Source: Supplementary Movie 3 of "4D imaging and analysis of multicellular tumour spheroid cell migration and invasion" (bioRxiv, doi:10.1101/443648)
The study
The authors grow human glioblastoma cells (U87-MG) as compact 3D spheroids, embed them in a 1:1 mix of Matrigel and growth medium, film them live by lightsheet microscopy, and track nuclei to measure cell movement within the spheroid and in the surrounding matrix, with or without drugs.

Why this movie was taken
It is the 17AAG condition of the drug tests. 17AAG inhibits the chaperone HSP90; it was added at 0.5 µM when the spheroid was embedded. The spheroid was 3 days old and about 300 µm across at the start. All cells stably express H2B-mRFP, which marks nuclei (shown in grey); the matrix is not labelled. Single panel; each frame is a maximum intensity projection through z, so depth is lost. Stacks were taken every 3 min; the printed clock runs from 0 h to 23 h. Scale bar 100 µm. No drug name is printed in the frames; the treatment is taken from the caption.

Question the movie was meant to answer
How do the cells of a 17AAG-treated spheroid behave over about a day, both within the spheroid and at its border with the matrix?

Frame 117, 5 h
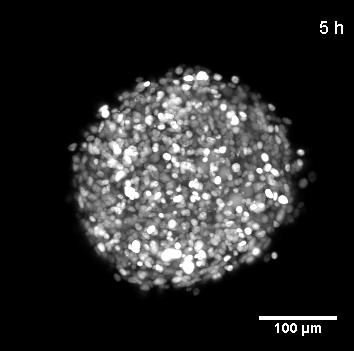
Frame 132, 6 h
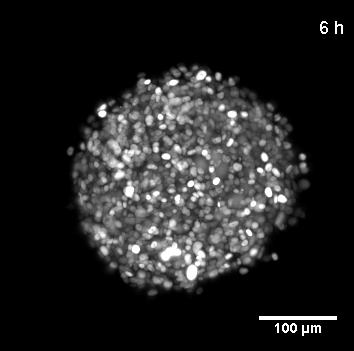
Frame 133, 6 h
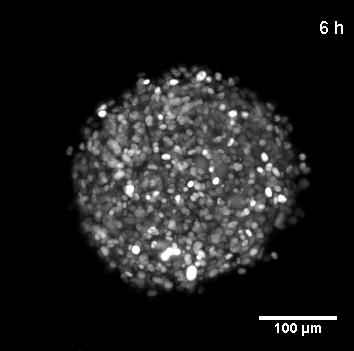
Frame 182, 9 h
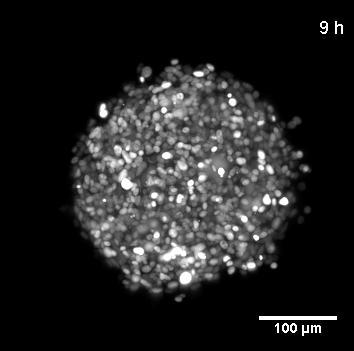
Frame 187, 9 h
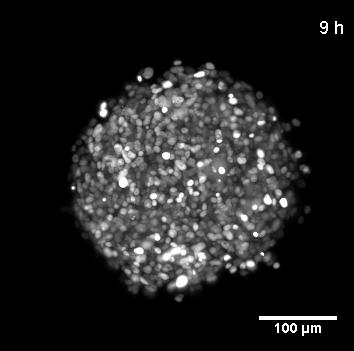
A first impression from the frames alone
Invasion stalls before death rises and while inner cells still move well. Seen: escapees already slide back at about 6 h and again at 9.4-12 h. Compact chromatin bodies become numerous only after about 12 h, and inner displacement falls gradually. Inference: shallow invasion is probably not just a result of dying or immobile cells. A separate step, such as persistence, matrix grip or release from neighbours, may fail first. If so, HSP90 clients for adhesion or polarity may be lost earlier than those for survival.

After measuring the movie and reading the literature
Treated tumour ball: weak invasion, slow inner cells
In the one HSP90-inhibitor movie, far fewer cells lie outside the tumour ball than in two comparison movies, clearly so after about 6 hours, but those outside are not shown to turn back more often, and cells inside already move less in the first 3 hours, so no separate step can be shown to fail first.

What cannot be tested comes first: there is one 17AAG movie, no pre-drug frames, no death marker, no depth and no protein data. Cause, mechanism and the exact order of death are therefore inferred or open.

The first reader proposed that escaping cells slide back at 6-12 h, before death rises and while inner cells still move well, so that a border-specific step fails first. I tracked nuclei here and in the untreated and cilengitide movies with the same code.

Part holds. Nuclei more than 10 um outside are fewer than in 2 of 2 comparison movies in every window; at 6-9 h there are 21.7 against 56.6 and 132.8. Some cells do slide back. From 9.4 to 12 h, 61 tracks drift inward at -0.94 um/h [-1.71, -0.20], while both other movies drift outward. The outside deficit precedes any clear excess of compact bodies. That death count is weak, however: it rises from about 20 to about 30, with few early frames, and untreated cells show 25-30 early.

The rest does not hold. The reader's first refutation test was an equal return probability over 10 h: it is 0.118 (111 tracks), against 0.151 (103) and 0.089 (211), and neither difference excludes zero. This does not prove equality, and at 9.4-12 h return is borderline higher than untreated (+0.08 [-0.01, 0.17]). The second was an equally early fall of inner speed: inner diffusion is 0.52-0.64 of the comparisons at 0-3 h and falls through 12 h. Nor is there a lasting stall, since the outside count rises to 16-20 h.

Several measurements go against my reading of general slowing. Radius growth at 0-3 h equals untreated; rim advance overlaps untreated until 12 h; escapee advance at 6-9 h overlaps both movies; and the early inner difference may predate the drug. General loss of motility is still the simplest account (0.60). An extra border failure is possible (0.22).

The paper already states the main dissociation: 17AAG blocks invasion but not movement inside, which is slower and less directional (Fig 5E-G; replicates in Fig S3C). In the parts I read it does not plot return, death or their order. The nearest paper opened, PMC3349530, reports inhibited U-87 spheroid invasion by 17-AAG at 24 h below the growth-inhibiting dose. What is left as new is a drift episode in one spheroid, so I score this low.

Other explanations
(a) A separate border step (persistence, matrix grip, release) fails in addition to, or before, general motility. For: at 9.4-12 h advance and drift are below 2 of 2 comparisons, and return is borderline higher than untreated (+0.08 [-0.01, 0.17]). Against: 0-10 h return not raised; inner motion lower already at 0-3 h. Probability 0.22.
(b) Death limits invasion. Against: the outside deficit is present by 6-9 h (21.7 against 56.6 and 132.8) when capped compact bodies are about 21, not above the untreated count of about 26. For: brightness scaling blocks a clean early count, and dying cells need not be compact. Probability 0.06.
(c) Spheroid-to-spheroid or starting-state differences, gel pull or relaxation. One treated spheroid, no pre-drug frames, unlabelled matrix. Against for weak invasion: source Fig S3C plots three treated spheroids with small outward shift. Not excluded for the early inner difference or the 9-12 h pause. Probability 0.10.
(d) Display or detection artefact. Affects compact-body timing; the outside-count order survives a five-fold stricter threshold. Probability 0.02 for invasion.

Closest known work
Nearest, opened: PMC3349530: U-87 MG spheroids in Matrigel with 17-AAG; invasion reduced by 24 h at doses below the growth-inhibiting dose (3D 0.82 uM); migration effect called at least partly independent of proliferation, with MET, SRC and FAK named as HSP90 clients. Same cells, drug and kind of matrix. Left as new here: only per-hour drift and return of border nuclei beside inner displacement, in one treated spheroid.
PMC5542187 (opened): HSP90 inhibitor NVP-AUY922 in two other glioblastoma lines; 2D tracking of speed and directionality, strong anti-migratory effect, actin changes, FAK and other proteins examined, lysates at 3 and 24 h. No spheroid border.
PMC4506363 (opened; no match for 17-AAG or HSP90): U87 spheroid live invasion assay (abstract).
PMC5794796 (abstract only): AUY922 suppresses motility and invasion in prostate cancer cells.
PMC7912456 (abstract only): 17-AAG induces apoptosis in glioma lines.

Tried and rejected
Coarse nuclear detection found only about 370 peaks per frame, replaced by a finer gain-normalised one with about 500. A first tracking script failed on a library argument. Raw compact-body counts depend on saturation, so capped counts were used; movie 2 is too saturated for a comparison after about 7 h, except for two frames at 9-10.5 h. The 99.8th percentile radius was contaminated by a detached object in movie 1 and not used. Tracks of 1 h favour slow, easily followed nuclei; 30-min tracks agree on lower inner displacement in all windows and lower escapee advance, least clearly at 3-9 h. The tracker finds advance of about 0.3/h in the other movies, so the low treated value is not a blind measurement. D is below the paper's value, and these are projected 2D tracks; only ratios are used. Withdrawn from my first version: that border invasion is clearly weak 'from the outset' (0-3 h radius growth equals untreated, and the early rim and escapee advance overlap it), that return is 'unchanged' at 9-12 h, and a late D ratio of 0.35-0.45 (it is 0.26-0.43).

